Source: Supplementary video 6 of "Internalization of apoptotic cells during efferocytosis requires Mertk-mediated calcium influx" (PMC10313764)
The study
The authors ask what intracellular calcium does in phagocytes during efferocytosis, the uptake of apoptotic cells. As surrogates for apoptotic cells they use polystyrene beads 6-8 µm across, coated with phosphatidylserine (PS beads).

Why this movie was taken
It compares F-actin in live mouse bone marrow-derived macrophages (BMDMs) given PS beads, without (left, Ctrl) or with (right, BAPTA-AM) pretreatment with BAPTA-AM, an intracellular calcium chelator (5 µM for 30 min in the methods). Top row: SiR-actin alone, a live F-actin probe, in red on black. Bottom row: the same fields with SiR-actin over DIC (grey), where the beads appear as smooth round spheres. The beads were Cy3-labelled according to the matching figure, but no Cy3 channel is labelled here. Yellow asterisks are the authors' marks for beads being engulfed. Time-lapse confocal microscopy, one image every 20 s for 30 min; no clock is printed. Scale bar 20 µm.

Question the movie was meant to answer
How does the F-actin signal around PS beads behave over time in control and BAPTA-AM-treated macrophages, and does it differ between them?

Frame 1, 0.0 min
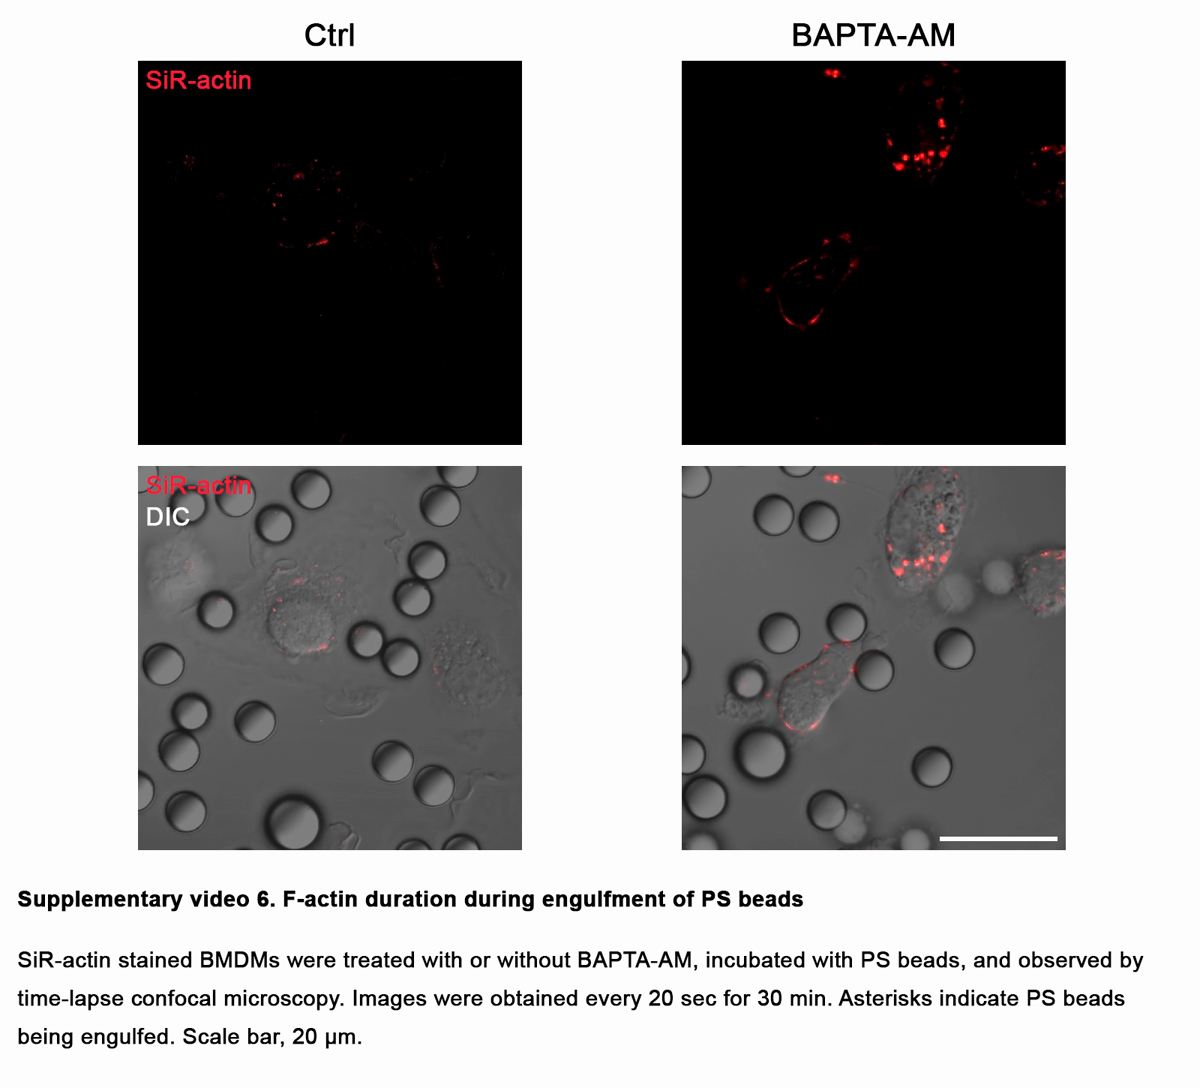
These mouse macrophages clear dying cells by recognising phosphatidylserine (PS), and here PS-coated beads stand in for the corpses. In phagocytes generally, PS receptors or bridging molecules signal through Rac to Arp2/3, and branched actin pushes a membrane cup around the target. The actin must then disassemble so that the sealed phagosome can move inward and mature. SiR-actin reports filament build-up and loss. BAPTA-AM, trapped inside cells once esterases cleave it, buffers calcium rises, so the comparison asks whether calcium affects how cup actin forms or how long it persists.

Neither condition shows a cup yet: no bead carries an F-actin ring or an asterisk. The central control macrophage is spread, with a thin lamella around its thicker body, and holds only sparse actin puncta and a short cortical arc; the nearest bead pair lies just beyond it. In the BAPTA-AM field, an elongated macrophage already abuts two beads at one end, yet its strongest cortical actin lines the opposite end. Its upper neighbour has bright actin clumps, possibly podosome-like adhesions, away from any obvious cup. Actin looks stronger with BAPTA-AM, but with so few cells, differences in probe loading or focal plane could explain that, so each bead's signal is best followed over time.

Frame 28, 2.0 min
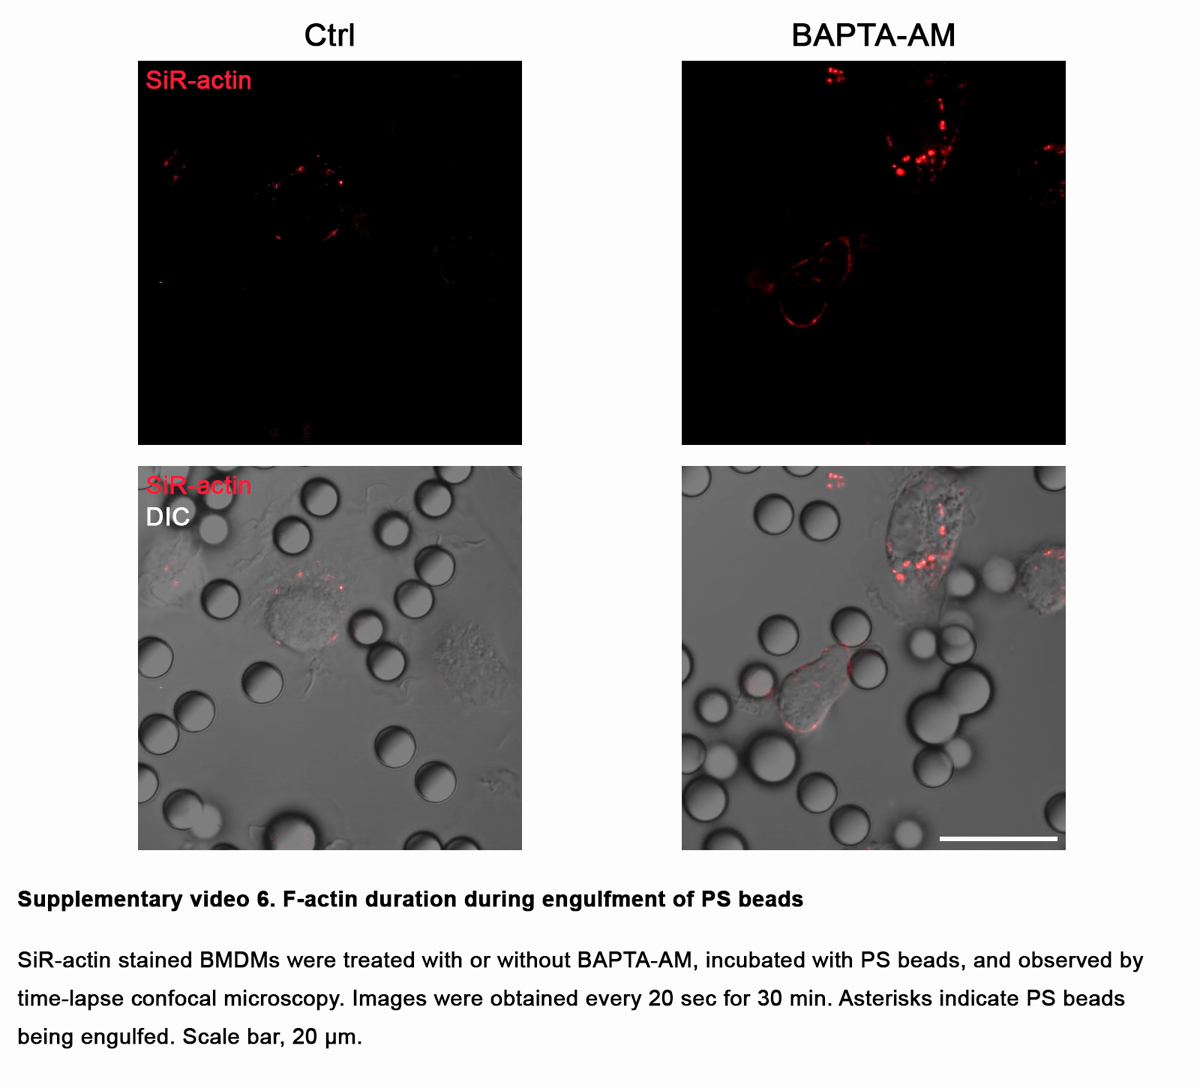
Neither macrophage group has built a clear phagocytic cup, but the BAPTA-AM-treated elongated cell is reorganising its cortex where it meets beads. The scattered actin spots at its two-bead end have joined into a thinner, more continuous arc along the contact, while actin at the opposite end persists. On its other side, a faint, diffuse SiR-actin patch now overlaps a bead beside a thin process. These could be early contact responses, but neither wraps a bead, and ordinary cortical remodelling or out-of-focus signal could look the same. If they are cup precursors, calcium buffering has not prevented actin recruitment.

The upper BAPTA-AM cell keeps its bright clumps in place and has a thin lamella spreading from its lower edge. In the control macrophage, puncta appear and fade within tens of seconds and the cortical arc has shrunk to spots, suggesting rapid filament turnover; the faint signal at its nearest bead is not a ring. Nothing yet permits a comparison of how long cup actin lasts.

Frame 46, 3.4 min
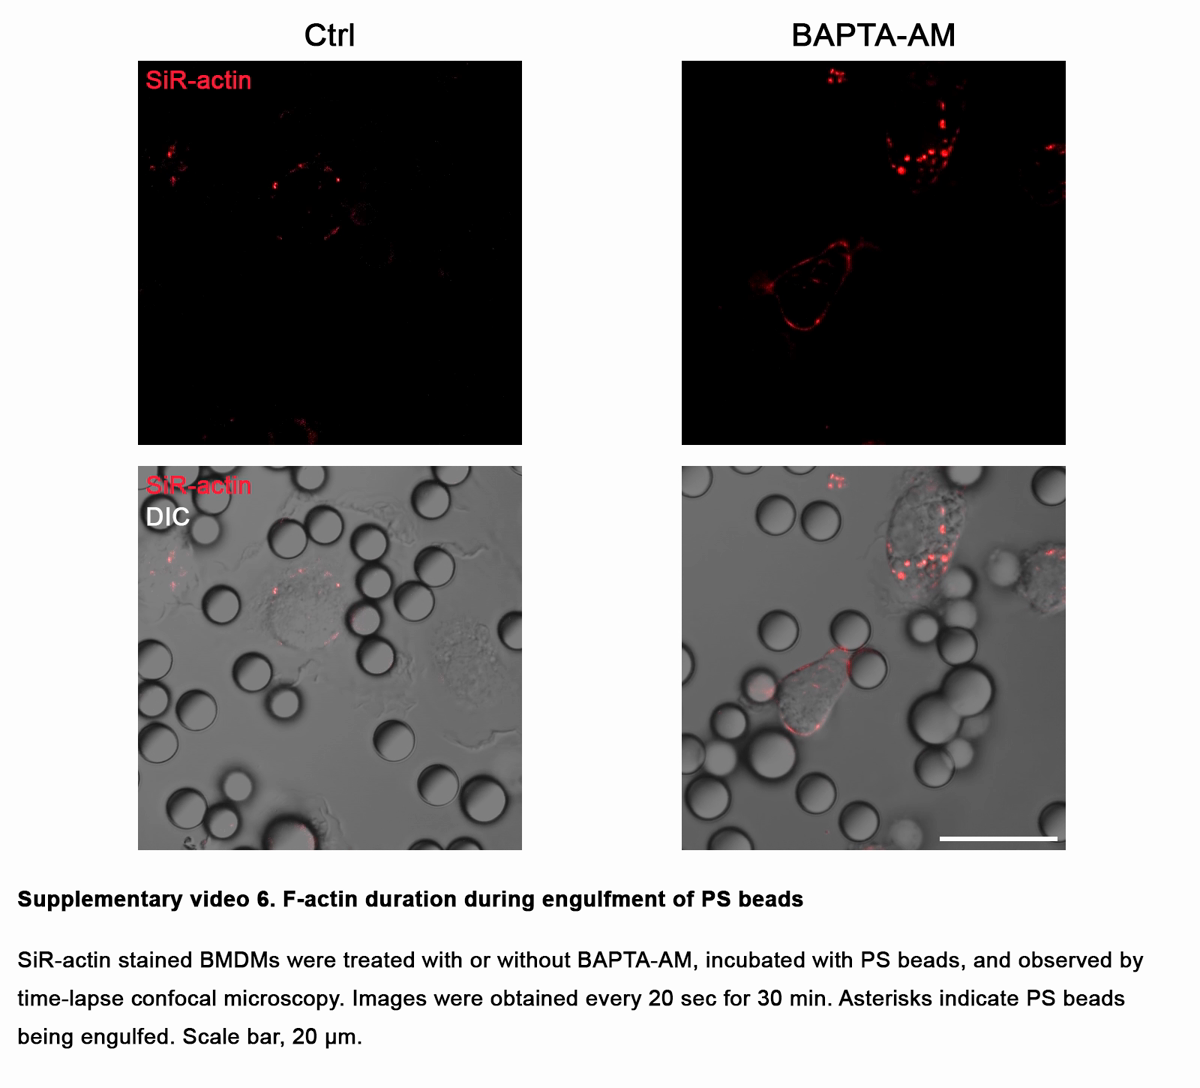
The elongated BAPTA-AM-treated macrophage is concentrating F-actin where it meets the bead on its flank. The diffuse SiR-actin patch reported earlier has brightened and now joins the cell's cortical outline at that contact, which favours local filament assembly over stray signal. It could be an early cup, although actin does not yet encircle the bead. The arc at the two-bead end persists without advancing around either bead, so contact alone has not led to engulfment there. The upper cell's clumps largely hold their places, as stable adhesions would.

In the control field, more beads are settling and gathering around the central macrophage, raising its chances of PS contact. Its nearest bead keeps only faint actin on the cell-facing side, while the cortical puncta keep turning over. At the lower edge, SiR-actin strengthens beside a large bead next to a thin lamella, possibly an early response by a cell mostly outside the field. Without a completed cup in either condition, actin duration still cannot be compared.

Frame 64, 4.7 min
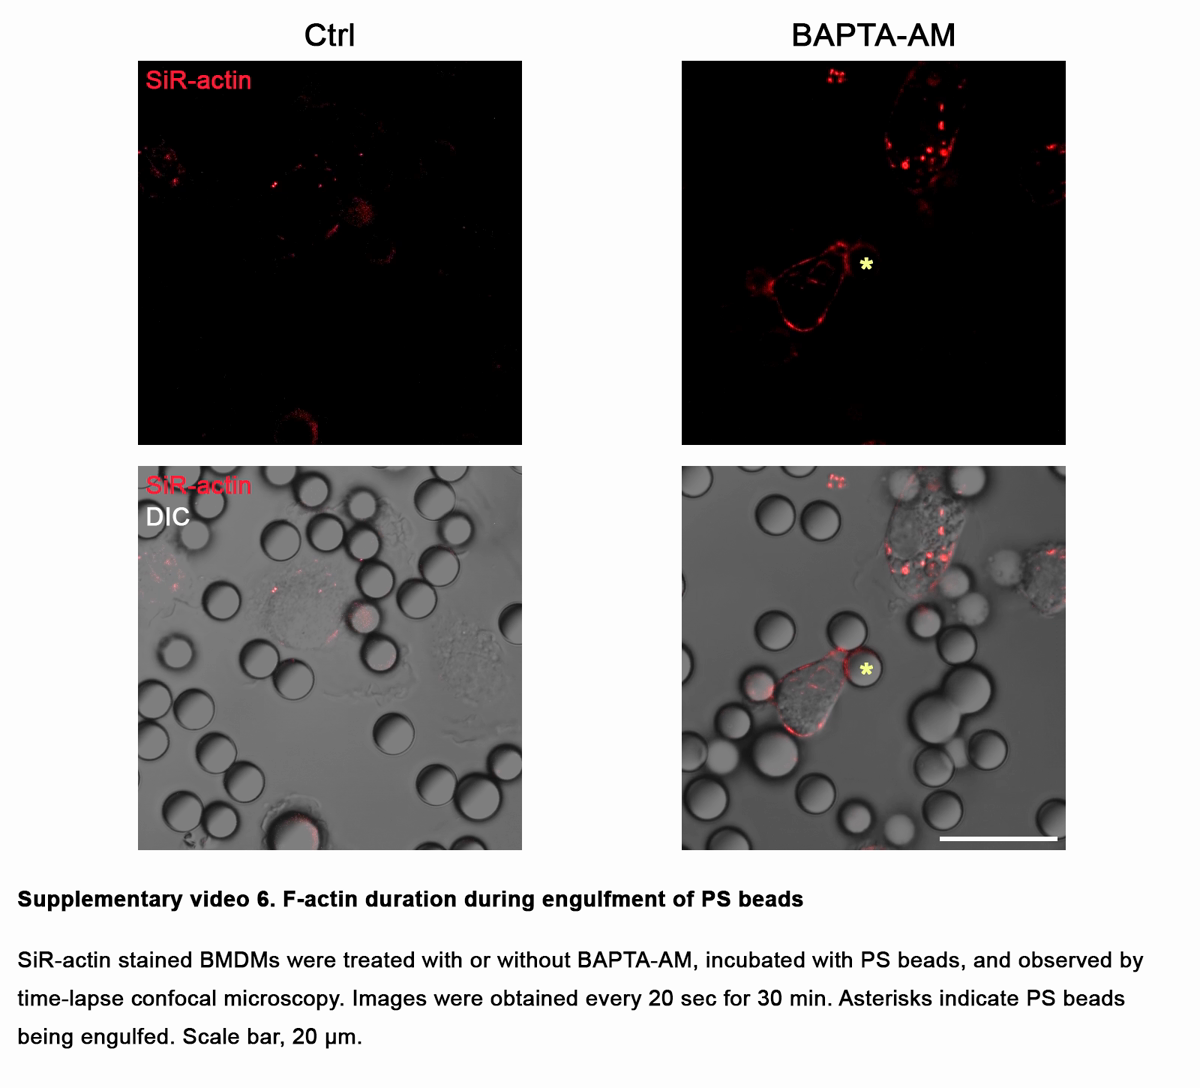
The elongated BAPTA-AM-treated macrophage has begun engulfing one of the two beads at its end, so the arc that had stalled there was probably a cup precursor. The authors mark this bead from 3.6 min, and by 4.7 min F-actin curves from the contact onto the bead's near and upper sides, consistent with branched actin pushing membrane around it. The ring is still incomplete. Calcium buffering has therefore not blocked cup initiation. The flank bead keeps its actin patch without a clear ring, and the upper cell sends faint actin toward a bead below it.

Control macrophages are responding too, though no bead is marked. From about 3.8 min, a diffuse actin patch builds over the bead beside the central cell, possibly a cup seen face-on. At the lower edge, actin strengthens into an arc along the large bead as a ruffled lamella spreads around it. The BAPTA-AM bead being marked first says little about speed, because contact times differ; the useful measure will be how long each actin signal lasts.

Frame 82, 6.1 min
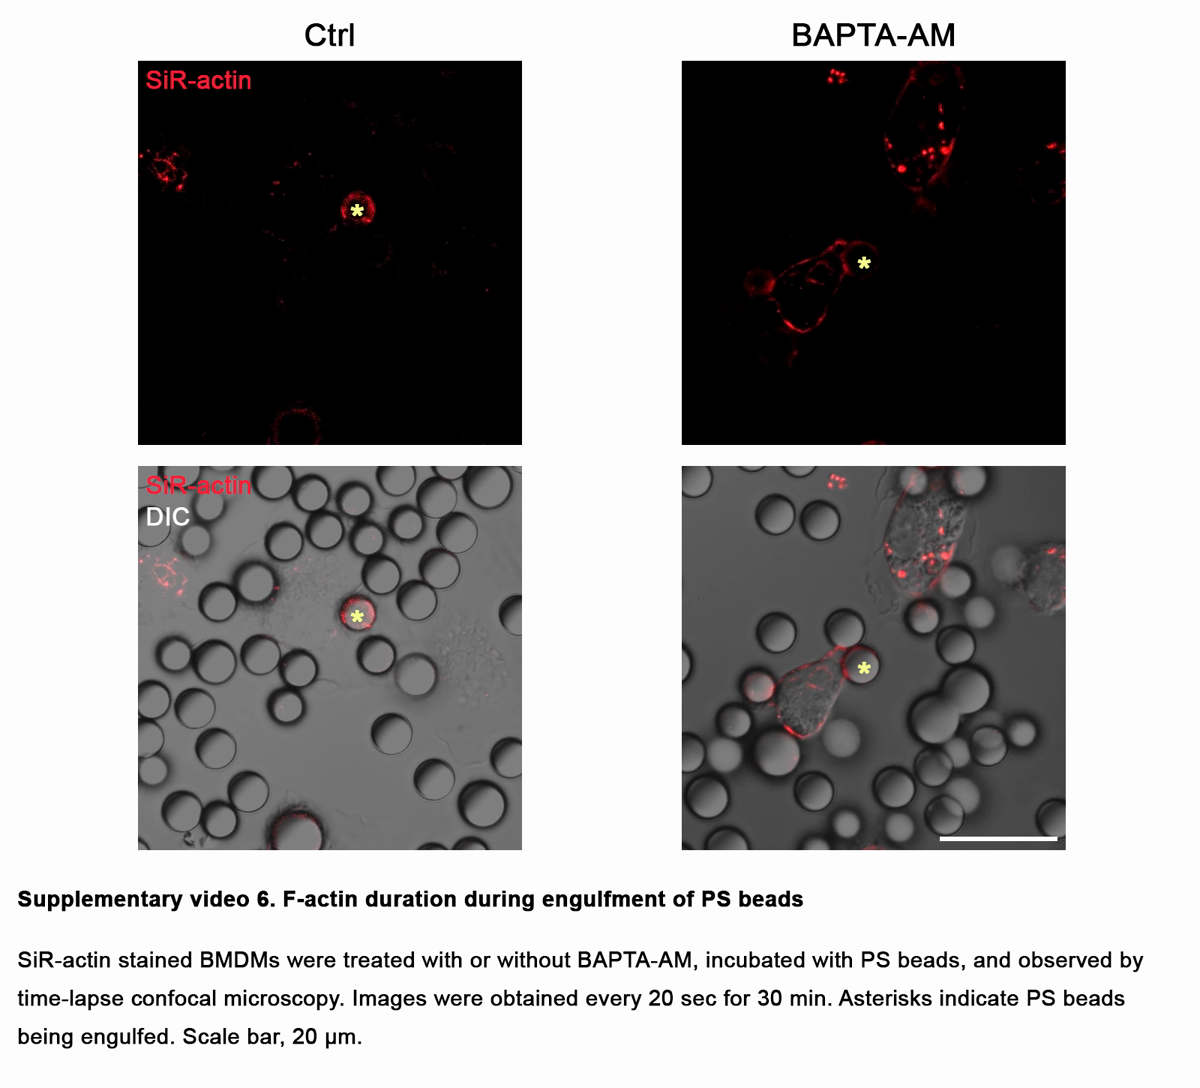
The central control macrophage has built the first clear F-actin ring of the movie. The diffuse patch over its neighbouring bead, marked from about 5.2 min, gains a rim by 5.4 min and becomes a bright, nearly continuous ring by 6.1 min, which supports the earlier reading of a cup seen face-on. Actin assembly at the advancing cup probably outpaces disassembly here. A single plane cannot show whether the cup has sealed. At the lower edge, the actin arc spreads around more of the large bead while dimming, as if its dense actin were redistributing or turning over as the cup extends. The neighbouring control cell, nearly dark at the start, has meanwhile lit up with dense actin clusters, about threefold brighter than at 4.0 min; they lie inside the cell away from any cup, perhaps as podosomes, though focus may contribute.

The BAPTA-AM-treated macrophage advances little on its marked bead: actin still hugs the near and upper sides, about 2.5 min after marking. Its flank bead's patch is becoming more ring-like, so cup actin still assembles with calcium buffered. One slow bead cannot establish delayed engulfment, and neither marked bead has yet lost its actin.

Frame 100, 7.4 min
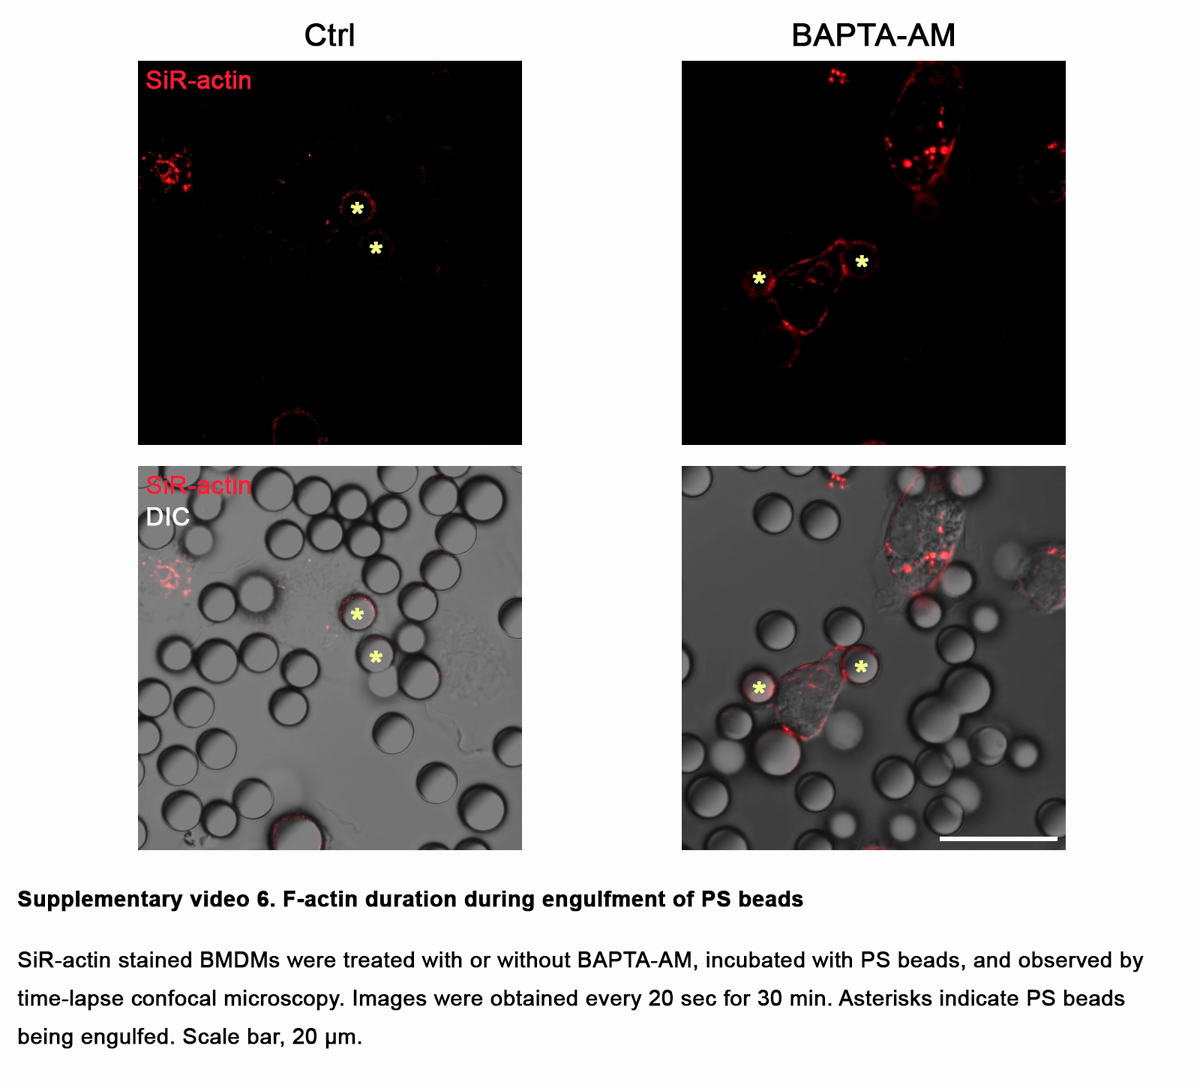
The control macrophage is now losing actin from its first cup, the first sign of disassembly on a marked bead. The F-actin ring stays bright until about 6.5 min, dims by 6.7 min and is a faint, broken rim by 7.4 min, about 2 min after the bead was marked. Net filament loss is the likely cause, as expected when a cup closes, though closure itself is not visible. The neighbouring cell's actin clusters stay bright, arguing against general bleaching, but a local focus change remains possible. A second adjacent bead is newly marked, with barely detectable actin.

The BAPTA-AM-treated macrophage keeps actin on its end bead almost 4 min after marking, still strongest at the contact. Its flank bead, marked by 6.5 min, dims over its face but retains a rim and a strong contact-side band. At the opposite end, an actin arc follows an unmarked large bead, so that cortex may also be responding to contact. Longer persistence with calcium buffered is now suggested, but the end bead's cup may simply be unfinished.

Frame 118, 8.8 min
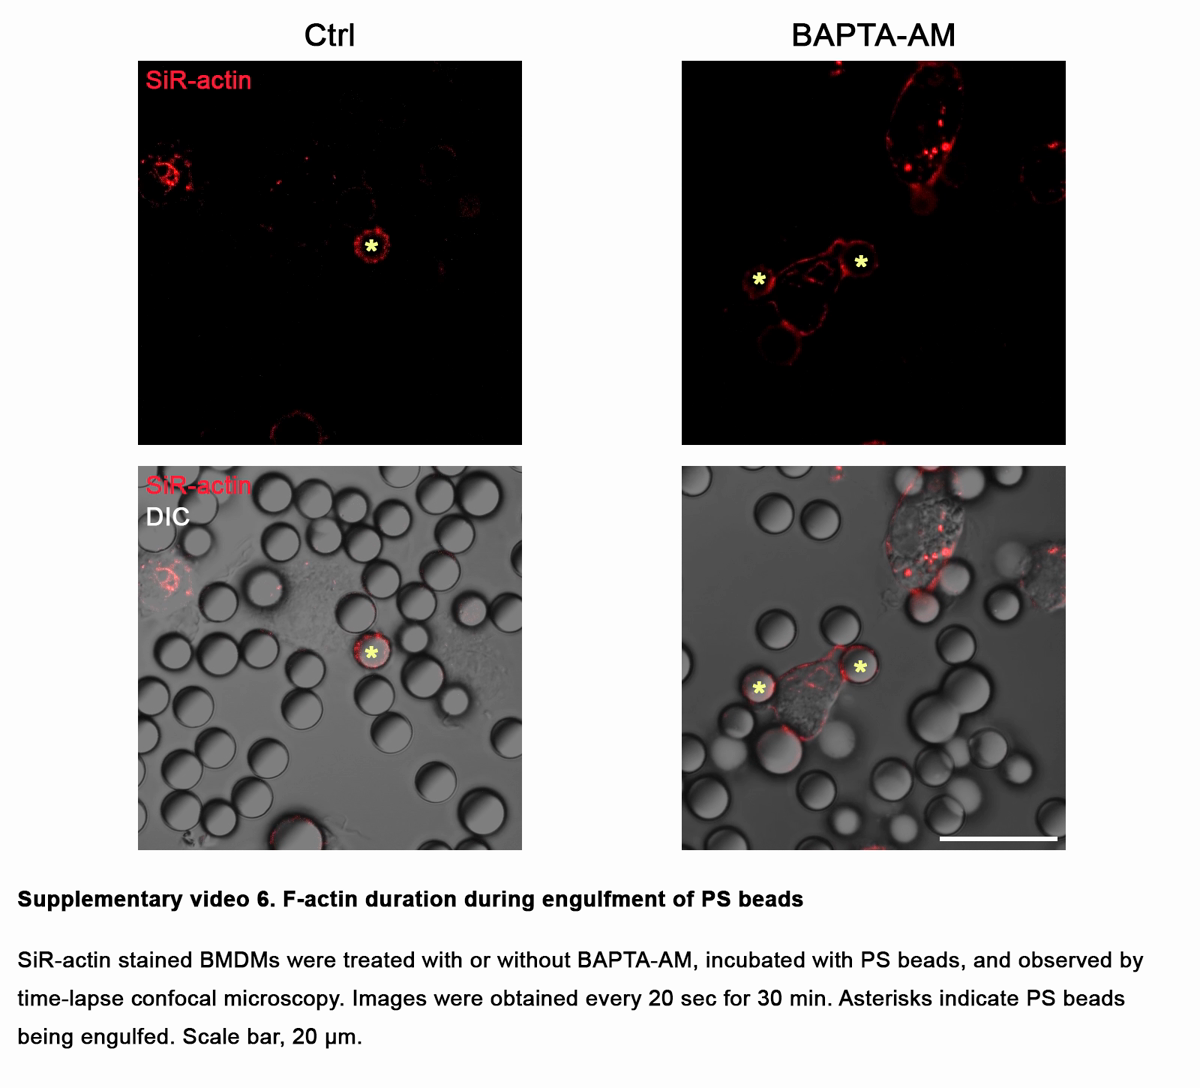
The control macrophage is finishing one round of cup actin while starting another. Its first bead has lost nearly all its F-actin rim, and the authors drop its mark by 7.9 min, giving a marked period of roughly 2.5 min. The touching second bead gains an arc on its upper side by 8.1 min, which spreads into a bright, clumpy, almost complete ring by 8.8 min. Because this cup brightens right beside the fading one, a focus change or bleaching is now a weaker explanation for the first loss; local disassembly, perhaps freeing actin for the next cup, fits better.

The BAPTA-AM-treated macrophage still holds actin on both marked beads, more than 5 min after marking for the end bead and over 2 min for the flank bead. On the end bead, actin that was limited to the near and upper sides at 4.7 min has crept onto the underside, so this cup is still extending, only slowly. Its opposite-end arc now extends as a faint rim around the large unmarked bead. Its upper neighbour has gathered dense actin against the bead below it, which has come about 3 µm closer to the cell body since 3.7 min. Assembly thus continues with calcium buffered, and the end bead's long-lived signal points to a slow cup at least as much as to delayed disassembly.

